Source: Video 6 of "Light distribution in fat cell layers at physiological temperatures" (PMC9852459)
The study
The authors combine computer models of light passing through packed fat cells with optical coherence tomography of human and pig fat slices and microscopy of abdominal fat in living, anaesthetised rats. They ask how fat tissue distributes light, and how heating, compression or an optical clearing agent affects this.

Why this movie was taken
The file has no descriptive caption, so its exact condition is unsure. It is most likely one of the microscope recordings of rat abdominal fat, exposed by laparotomy and filmed in reflected light with a monochrome camera and 10x objective. No fluorescent marker is used: grey level is the light reaching the camera. The light source could be white light, a 517 nm green LED or a 632.8 nm He-Ne laser. The fat may be untreated, or treated with hot saline (50 °C), pressed with a 200 µm fibre tip, or given the clearing agent PEG-300; which applies is not known. One panel. The paper states recording at 25 frames per second; no clock or scale bar is visible in the frames supplied.

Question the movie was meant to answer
How is light distributed across living fat tissue, and does the pattern or brightness change during the recording?

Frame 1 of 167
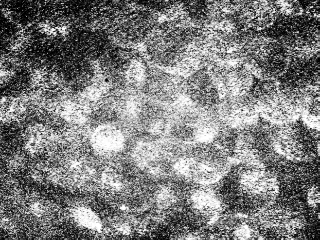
White adipocytes in rat abdominal fat are probably what is being filmed here. Each such cell is almost filled by one triglyceride droplet, which squeezes the cytoplasm and nucleus into a thin rim. Capillaries, collagen and interstitial fluid fill the narrow gaps between cells. Lipid absorbs little visible light but has a higher refractive index than the watery rim and fluid around it, so each droplet can act as a small lens, and a packed layer redirects light from cell to cell. Heating can melt the more ordered lipids, compression can push out fluid and flatten cells, and PEG-300 can reduce the index mismatch; which of these applies here, if any, is unknown.

At the start, the tissue distributes light very unevenly. Discrete round to oval patches, plausibly the size of single adipocytes, return much more light than their surroundings, as expected if individual droplets concentrate or redirect it. Some patches merge, perhaps where neighbouring cells overlap in depth. The darker zones between them could be vessels, septa or simply poorly lit tissue. Cell borders are not resolved, because strong grain (camera noise or laser speckle) hides them, so matching one patch to one cell remains a guess. This pattern is the baseline for judging later change.

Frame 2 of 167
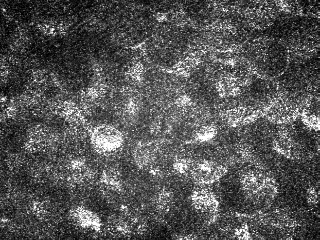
The adipocytes probably did nothing here. The whole field dims within one frame (about 40 ms at the stated 25 frames per second), while every recognisable patch keeps its place and outline. Lipid melting, fluid displacement or PEG-300 diffusion would hardly act so fast and so uniformly without shifting any cell, so a change in exposure, gain or illumination is the likelier cause.

With less saturation, the tissue shows more of its structure. The brightest oval body, plausibly one adipocyte, now has a bright margin, a dimmer upper interior and a brighter lower part. Such an uneven return would fit light reflecting and refracting at the curved boundary between lipid and watery cytoplasm, though speckle blurs the detail. Thin bright strands and a faint arc between patches may be collagen, capillary walls or cell edges.

This corrects the first note: saturation as well as grain hid borders and merged patches, so this frame is the better baseline for brightness.

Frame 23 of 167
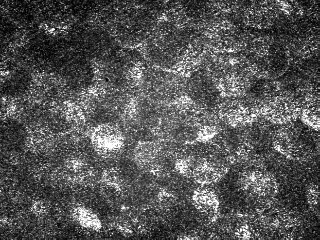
The adipocyte layer held steady over this interval, about 0.7 s. The bright cell-sized bodies, the band of bright tissue and the dark zones stay within a few hundredths of a body width of their places, and brightness shows no lasting trend. Nothing indicates that cells flattened, droplets changed shape or fluid left the gaps. The lasting light pattern is therefore probably set by how droplets and their surroundings are arranged.

Within that stable layout, the fine grain keeps changing, probably because tiny movements of blood, fluid or membranes shift laser speckle. A bright spot inside one oval body in the central cluster fades, returns and fades again, so it is not a progressive response. Taken together over the interval, the frames show what single ones hide: the brightest body keeps a thin margin and a dimmer upper interior above its bright lower part, and the large body at lower right has a faint rim enclosing both its bright patch and the dark zone beside it. These rims are probably the boundary between lipid and the watery cytoplasm, so that large adipocyte is clearly wider than its bright patch.

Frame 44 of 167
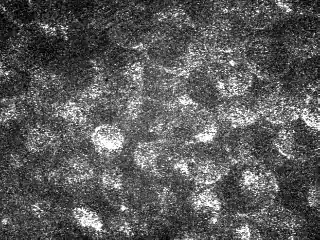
The fat layer is still not visibly responding. Over about 0.7 s the bright bodies keep their places, sizes and rank in brightness, apart from a sideways jog of about a twentieth of a body width near the start, which reverses within about 0.2 s. There is no sign of flattening, droplet fusion or progressive clearing. Individual margins sharpen and blur again, as expected from changing speckle over fixed cells.

What persists says more about how the adipocytes handle light. Several bodies have a lasting bright arc along one side: the lower edge of an oval in the central cluster, and a short strip on a body near the right side. These arcs probably mark where the curved lipid-cytoplasm boundary or surrounding collagen reflects light toward the objective. The large adipocyte at lower right sends light back mainly from one part of its interior. Its faint rim, which persists when the interval's frames are taken together, runs around both that patch and the dark curved zone. The dark zone therefore probably belongs to the same cell rather than to a vessel, and patch size should not be read as cell size.

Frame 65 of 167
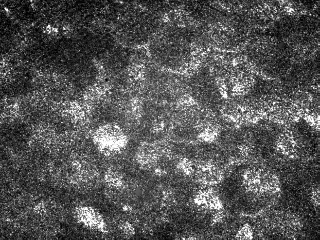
The fat layer makes small sideways jogs as one piece, so something is tugging on the exposed tissue or shifting it relative to the objective. About 0.2 s into the interval, the bright bodies shift together by less than a tenth of a body width, and the grain smears along that direction. They return, jog slightly again, then shift the same way by this frame. Neighbouring cells keep their spacing, so this is not flattening, swelling or fluid loss. Breathing or the heartbeat could do this, but the jogs are small and irregular, and no rhythm can be established.

Because the grain smears with the tissue, much of it is probably laser speckle rather than camera noise alone.

Fresh speckle also changes which parts of each cell can be read. The side arc on the body near the right edge breaks up into a ring-like patch at the end, although over the whole interval the arc is as strong as before. Between the jogs the large adipocyte's right margin and the upper edge of its dark zone stand out even in single frames, supporting one rounded cell around both. No lasting clearing or overall brightening is evident.

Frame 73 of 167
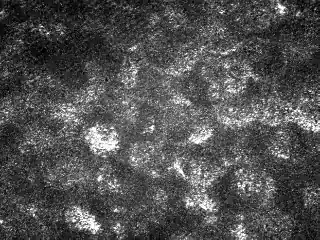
The fat layer starts to slide and probably also to leave the focal plane, as if the exposed tissue were being lifted, lowered or tilted. Over about 0.3 s the bright bodies move in one direction by roughly a quarter of the brightest body's width, with almost no turning back. At first they keep pace, but by the end their patches soften and have shifted unequally, from about a tenth to a quarter of a body width. Tilt or a change of depth would do this, because each droplet then sends its light back from a slightly different place; real compression would be expected to bring neighbours together consistently, and that is not seen. A breath or another body movement is a possible cause.

As the cells move, the light each one returns rearranges. The side arc on the body near the right edge re-forms within one frame and then shortens. An arc sharpens along the lower side of an oval in the central cluster, then fragments, leaving a short bright strand beside it. Fresh speckle probably explains the quickest of these changes.

The large adipocyte at lower right briefly shows a faint margin curving beyond its brightest part, in keeping with a cell wider than its bright patch. Nothing suggests clearing or lipid melting.

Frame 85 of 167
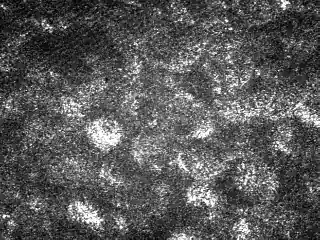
The fat layer goes out of focus and comes partly back, probably because the tissue moves in depth or tilts under the objective. Over about 0.2 s the rims and fine margins dissolve across the field and the bright patches become broad and soft, while overall brightness hardly changes. The large adipocyte's rim almost disappears. Patches also wander by different amounts, which suits a changing depth or tilt better than sideways sliding alone. By this frame the patches are sharpening again.

As focus recovers, the sheet moves roughly at right angles to its earlier slide by about a sixth of the brightest body's width and has not returned. A bright body at the field's lower edge has been carried into view rather than newly lit. A breath or another body movement could produce such a combined shift in depth and position, though movement of the objective would look similar.

A short strand beside the central cluster stays bright while the rims fade, so it is probably a real structure at a slightly different depth, such as collagen, a capillary wall or a cell edge. A tiny ring within the lower part of the cluster lasts only a few frames, which suits speckle or a brief focusing effect better than a new lipid droplet. Because the blurred cells are already regaining their shapes, this was not melting or clearing.

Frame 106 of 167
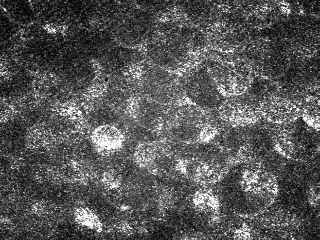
The fat layer is back in focus and returns to its resting place, completing a loop of about one second. Within about 0.1 s the cell margins are sharp again. The sheet stays displaced for another quarter of a second, then jumps back in a single frame by about a sixth of the brightest body's width, carrying the body at the lower edge out of view. It then holds still apart from small sideways jogs, within a few hundredths of a body width of where it lay before the loop. An out-and-back shift in position and depth suits one breath or twitch. Regular breathing is less certain: an anaesthetised rat can take about 0.9 s per breath (PMC11979124), and no similar loop occurred during the two seconds before it.

The refocused cells look as they did before, so the loop changed neither droplets nor spacing. About 0.3 s into the interval a thin, nearly complete rim encloses the large adipocyte's bright patch and dark curved zone, as expected from a lipid-cytoplasm boundary with adjoining membrane and collagen. The patch is therefore only part of a rounded cell. Its later weakening in single frames is probably speckle, because the rim persists when neighbouring frames are taken together. The bright band also separates into cell-sized bodies. Early clearing is not favoured, since the pattern has simply returned.

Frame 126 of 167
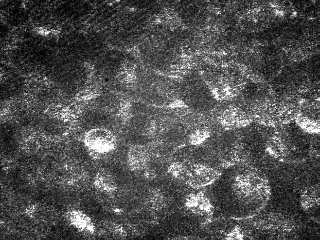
The adipocytes stay in place for most of this interval while the light reaching the camera dips, and then the sheet is carried sideways. About 0.4 s in, the field darkens by roughly a fifth within two frames and recovers most of the way over the next 0.1 to 0.2 s. The loss is nearly the same amount everywhere, so dim gaps lose proportionally more than bright cells, and no cell moves. A change in stray light or camera black level fits this better than lipid melting or clearing, which would alter the light returned by the droplets themselves.

For about 0.6 s the bright bodies barely move; in the last frame, about 40 ms, they shift together by nearly a quarter of the brightest body's width with their spacing unchanged. A hold followed by so abrupt a slide suits a tug on the tissue, though movement between animal and objective would look the same.

Most changes in individual cells are probably speckle. The body near the right edge briefly shows a rounded outline extending past its bright side arc, then loses it, so its bright patch too probably covers only part of a cell. The brightest body ends with a thin upper margin around a dimmer upper interior, the central oval regains its lower arc, and the large adipocyte's lower rim is clear again. Persistent clearing or melting is not evident.

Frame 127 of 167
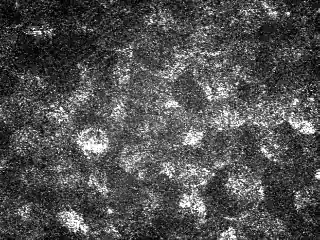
The fat layer continues the slide that began one frame earlier, at nearly the same speed, so something is still tugging on it or moving it under the objective. Within one frame, about 40 ms, the adipocytes move sideways together by roughly a fifth of the brightest body's width. Cells on both sides of the field travel nearly the same distance, so the sheet is carried with little visible stretching or squeezing. A bright spot at the right edge fits a reflector carried into view.

Thin rims fade in several cells at once: the oval's lower arc nearly disappears, and the large adipocyte's lower rim breaks into fragments. The broad bright patches survive, including the brightest body's lower part. An equally fast step left those rims clear one frame earlier, so motion blur is not enough; a fresh speckle pattern masking thin boundaries is likelier, since membranes and droplets would hardly change together this fast. Nothing indicates clearing or melting.

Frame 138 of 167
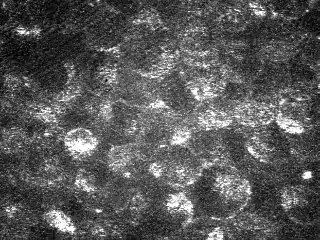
The fat layer finishes one slide, holds, and is pulled again in the same direction. The first slide dies out within about 0.1 s, and the adipocytes then stay almost still for about 0.2 s. They start to creep, and in the last frame, about 40 ms, they jump by a quarter of the brightest body's width, giving a total of about two fifths for the interval. Cells across the field travel nearly equal distances, so the sheet is carried rather than squeezed. The compact reflector at the right edge is now fully in view. Two pulls the same way without any return between them suit an intermittent tug by the animal or a shift under the objective better than an ordinary breath, which should swing back.

The lipid-cytoplasm boundaries come and go in single frames. The large adipocyte's lower rim is visible while the first slide dies out, weakens, and is clear again late in the hold; the brightest body now has a near-complete margin and the body near the right edge an outline extending beyond its bright arc. Rims therefore appear both at rest and in motion, as expected if changing speckle hides parts of fixed boundaries. The grain streaks along the slide in the last frame, which may average some speckle away. Cell spacing and overall brightness give no sign of clearing or melting.

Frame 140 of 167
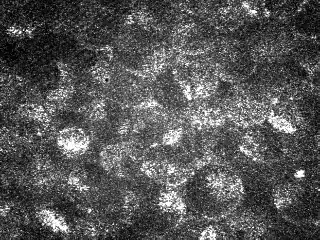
The fat layer is still being carried the same way, though it slows over these two frames. In about 80 ms the adipocytes travel on by roughly a quarter of the brightest body's width, with nearly two thirds of that in the first frame. Cells on both sides of the field, and the compact reflector, move by similar amounts, so the tissue is carried rather than compressed. A tug from the animal or a shift under the objective would look like this; two frames cannot tell them apart.

As the grain loses its streaks and becomes coarse again, the large adipocyte's lower rim fades, and the body near the right edge loses the outline beyond its bright arc. The brightest body keeps part of its margin. Coarse speckle probably masks thin lipid-cytoplasm boundaries more than speckle averaged along the slide. Membranes have probably not changed, and nothing indicates clearing or melting.

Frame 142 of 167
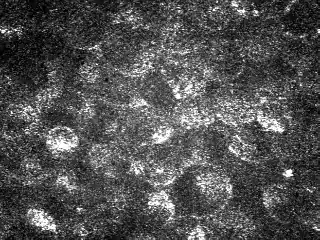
The fat layer is still being pulled, and its brief slowing has ended. Over two frames, about 80 ms, the adipocytes travel on in the same direction by roughly a third of the brightest body's width, split almost evenly between the frames. Cells across the field and the compact reflector keep pace, so the sheet is carried with little visible compression.

The grain streaks again in the first frame, when the large adipocyte's rim is clearest along its lower right. In the second the grain coarsens and that rim weakens, yet the brightest body shows a near-complete margin and the arc below the central cluster persists. Averaging of speckle along the slide therefore cannot explain every rim in a single frame; which stretch of a fixed boundary is masked probably also depends on the chance pattern of each frame. Unchanged spacing and overall brightness give no sign of clearing or melting.

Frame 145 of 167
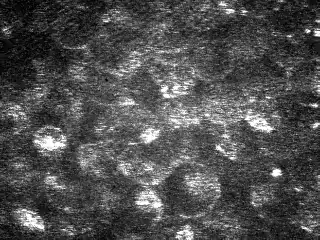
The fat layer is still being pulled the same way at a steady, slightly rising speed. Over about 0.1 s the adipocytes move by roughly two fifths of the brightest body's width, about half of it in the last frame. Neighbouring cells and the compact reflector keep pace, so the tissue is carried rather than compressed, and new reflectors enter at the right edge. Since frame 138 the sheet has travelled about one body width without turning back. A long breath could do this, but movement of the stage or animal is now more plausible than earlier notes implied.

The large adipocyte's rim sharpens along its lower right while the grain is still coarse, and its lower arc shows once the grain streaks. Different parts of one lipid-cytoplasm boundary therefore become readable in turn, probably because the speckle masking them changes from frame to frame. A curved lower border also appears under a dark rounded area at upper left, perhaps another poorly reflecting cell. Nothing indicates clearing or melting.

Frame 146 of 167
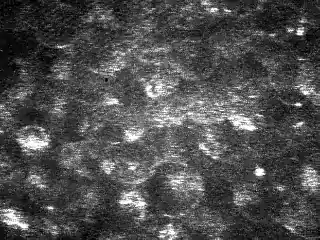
The fat layer is being pulled faster than at any earlier point. In one frame, about 40 ms, the adipocytes move on in the same direction by nearly half the brightest body's width, more than double the previous frame's step. A dark speck, presumably on the camera or optics, stays put, so the tissue is moving relative to the detector. Cells across the field and the compact reflector travel almost equally, without visible squeezing. Since frame 138 the sheet has gone about one and a half body widths without returning, so animal or stage movement now looks at least as likely as breathing.

The large adipocyte's lower and right rim weakens despite the fast slide, again showing that motion averaging alone does not reveal rims. Meanwhile the arc below the central cluster sharpens and runs into this cell's upper left margin, probably a border shared by neighbours. A body above the bright band becomes ring-like on one side, perhaps only through tilt or speckle. A bright body at the right edge has been carried in; nothing indicates clearing or melting.

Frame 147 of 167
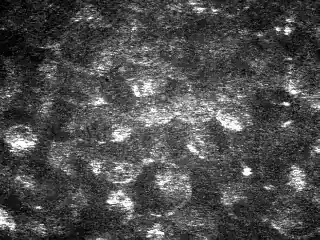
The fat layer keeps sliding the same way, about a quarter slower than in the previous step but still fast: roughly two fifths of the brightest body's width in one frame (about 40 ms). Adipocytes on both sides of the field and the compact reflector travel almost equally, so the sheet is carried without visible compression. It has gone about two body widths since frame 138 without returning, which keeps animal or stage movement at least as likely as breathing.

The large adipocyte's right and lower right rim returns, with a faint upper margin, so its rounded cross-section is again readable. The sheet is still moving fast and the grain is as streaked as before, so a fresh speckle pattern at the lipid-cytoplasm boundary probably matters more here than the degree of motion averaging. The border it appeared to share with the central cluster breaks into a lower arc and a bright knot, and the body above the bright band loses its ring-like side, so that ring was probably transient speckle. Nothing indicates clearing or melting.

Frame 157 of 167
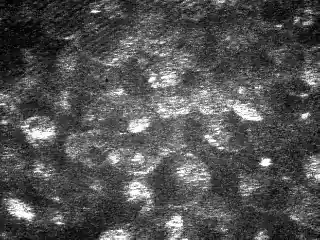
The pull on the fat layer has ended and reversed, which suits tissue relaxing after a breathing or other body movement. In the first 0.2 s or so, the adipocytes slow and stop after travelling about a fifth of the brightest body's width further. They then turn back, and most of a return of about three quarters of a body width comes in the last 0.12 s, with some displacement at right angles. The compact reflector and widely separated cells keep pace, so the sheet is still carried rather than squeezed. The reversal makes a one-way stage shift less likely, though recovery is only partial and an animal movement remains possible.

The large adipocyte's rim is nearly complete while the sheet almost rests, then fades during the fast return, further evidence against motion averaging as the main explanation. The cell with a bright side arc now shows a faint rounded border around a dark interior, so its arc too probably marks only part of a larger cell. Nothing indicates lasting clearing or melting.

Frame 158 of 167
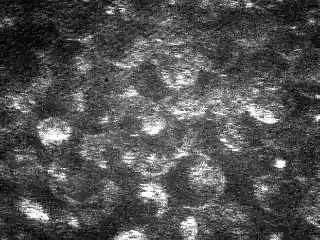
The fat layer keeps sliding back, probably relaxing after the animal movement, or possibly the breath, that pulled it. In one frame, about 40 ms, the adipocytes return by nearly half the brightest body's width, close to the fastest outward step. The compact reflector and bodies across the field keep pace, so there is no visible squeezing. Over half of the outward travel since frame 138 is now recovered, further weakening a one-way stage shift.

Part of the large adipocyte's rim reappears despite this speed: its upper and right margins show, with a lower strand, and the arc below the central cluster again runs toward its upper left border. Speed alone therefore neither hides nor reveals these rims. Meanwhile the side-arc cell loses its faint border, and a curved outline appears beneath a dim area at lower left, perhaps another poorly reflecting cell. Fresh speckle over fixed lipid-cytoplasm boundaries fits these mixed changes better than clearing or melting.

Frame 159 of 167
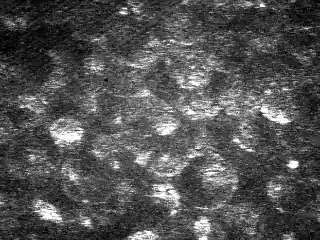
The fat layer keeps sliding back but starts to slow, as expected if stretched tissue is relaxing after a pull. In one frame, about 40 ms, the adipocytes return by about two fifths of the brightest body's width, compared with nearly half in the previous step. The compact reflector and widely separated cells travel almost equally, so the sheet is still carried without visible squeezing. Roughly four fifths of the outward travel since frame 138 is now recovered.

The large adipocyte keeps its upper and right margins, and its rim can be followed further toward the lower right, enclosing the dark zone. The arc below the central cluster still runs into its upper left border, which favours a real boundary between neighbours over chance speckle. The curved outline at lower left weakens, so the poorly reflecting cell suggested there remains a guess. Nothing indicates clearing or melting.

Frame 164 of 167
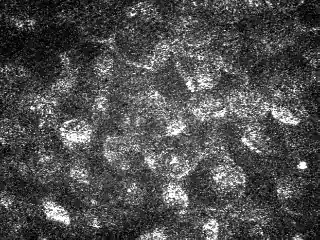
The fat layer slides back to nearly where it was at frame 138, but in a stop-start way, so it is not simply relaxing after a pull. The adipocytes return by about a sixth of the brightest body's width, drift slightly the opposite way for roughly 0.1 s, then move on by about a fifth in the last frame. A second small pull, perhaps from breathing or handling, could interrupt the recoil. The compact reflector and distant cells keep pace, so nothing is visibly squeezed. More than nine tenths of the outward travel since frame 138 is recovered, yet the sheet still lies about a body width from where it rested before the first sideways slide.

During the near-rest, the large adipocyte's rim closes almost completely around its bright patch and dark zone, then its lower part fades as the slide resumes. Beside the central cluster, a dim rounded body with a brighter outer edge now persists over several frames, so it is probably another adipocyte. The lower-left outline is lost, weakening the suggestion of a cell there. Changing speckle probably selects which borders show; nothing indicates clearing or melting.

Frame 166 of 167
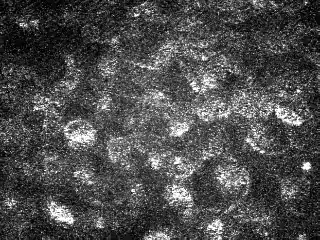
The fat layer is still creeping back, probably recovering from whatever pulled it. Over about 80 ms the adipocytes return by roughly an eighth of the brightest body's width, mostly in the second frame. The compact reflector and cells across the field keep pace, so nothing is visibly squeezed. The sheet is now level with its frame 138 position along the pull, but remains nearly a body width from where it rested before the first slide, so the displacement has not been undone. The grain streaks in the first frame, despite its small net shift, so the tissue may have moved back and forth during that exposure.

The large adipocyte's upper margin sharpens over its dark zone, then fragments, while its right margin persists. The brightest body ends with a near-complete rim around its dimmer upper interior, so different cells again show their lipid-cytoplasm boundaries at different moments. Changing speckle over fixed boundaries remains the likeliest reason.

Close to the recording's end, the bright bodies keep their spacing and the field shows no lasting brightness trend. Cell arrangement therefore probably sets the light pattern, with no visible clearing or melting.

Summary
White adipocytes are probably what is filmed. Each is mostly one lipid droplet, and light bends or reflects where lipid meets watery cytoplasm and interstitial fluid, so a packed layer distributes light unevenly. About every sixth frame repeats the one before, as when a 25 frames per second recording is stored at 30, so the movie lasts about 5.6 s. After a one-frame dimming that was probably a camera or lamp change, the layer held still, apart from tiny jogs, until about 2.2 s. It then made one loop of about a second: it slid, went out of focus, refocused while displaced, and jumped back to its resting place by 3.2 s. At about 3.9 s the field darkened by roughly a fifth and soon mostly recovered, without any cell moving. From 4.2 s the sheet was pulled sideways in steps, reaching about three widths of the brightest body from rest at 5.1 s, then slid back. It regained about two thirds of that distance and ended nearly one width from rest. Cell spacing was preserved throughout, apart from apparent shifts while out of focus. The loop could be one breath, but about two seconds without one before it argues against a regular respiratory rhythm, since an anaesthetised rat can take about 0.9 s per breath (PMC11979124). The long pull is at least as likely to be another animal or handling movement.

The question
The movie answers this partly. Light return is patchy at the scale of single cells, and the pattern travels with the tissue (frames 73, 138, 147, 166), so it belongs largely to the cells rather than to the illumination. Within cells, thin rims seem to come and go, but taking neighbouring frames together shows the same rims from the first second onward; they are lost only during the loop, when the tissue is out of focus. Changing grain, probably laser speckle, therefore explains most of the flicker. The two brightness changes (frames 1–2 and 117–118) affect the whole field and leave the cells in place; beyond them there is no lasting trend, and nothing indicates clearing, melting or compression. The movie cannot show whether heat, pressure or PEG-300 alters light distribution, because the treatment is unknown, it is short, and reflected light does not measure transmission. Slow changes could be missed.

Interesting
1. Cells return light from different sides: the brightest body from its lower part, the large adipocyte from its upper right, in every well-focused part of the movie. Local droplet curvature, tilt and neighbours may matter more than illumination direction. Moderately sure. Test by rotating the illumination and imaging membrane and lipid dyes in depth.

2. The large adipocyte's rim is nearly twice as wide as the brightest body and encloses a dark zone, so a bright patch can badly underestimate a cell; fairly sure. The rim has similar contrast before and after the loop, which argues against clearing. Test by filming the same cells under laser and white light, with focus tracking.

3. A compact, steady reflector keeps its position relative to the adipocytes (frames 138, 147, 166). It could be a small adipocyte, another cell, a vessel glint or attached debris; identity very uncertain. Test with lipid, nuclear and macrophage stains at the same site.

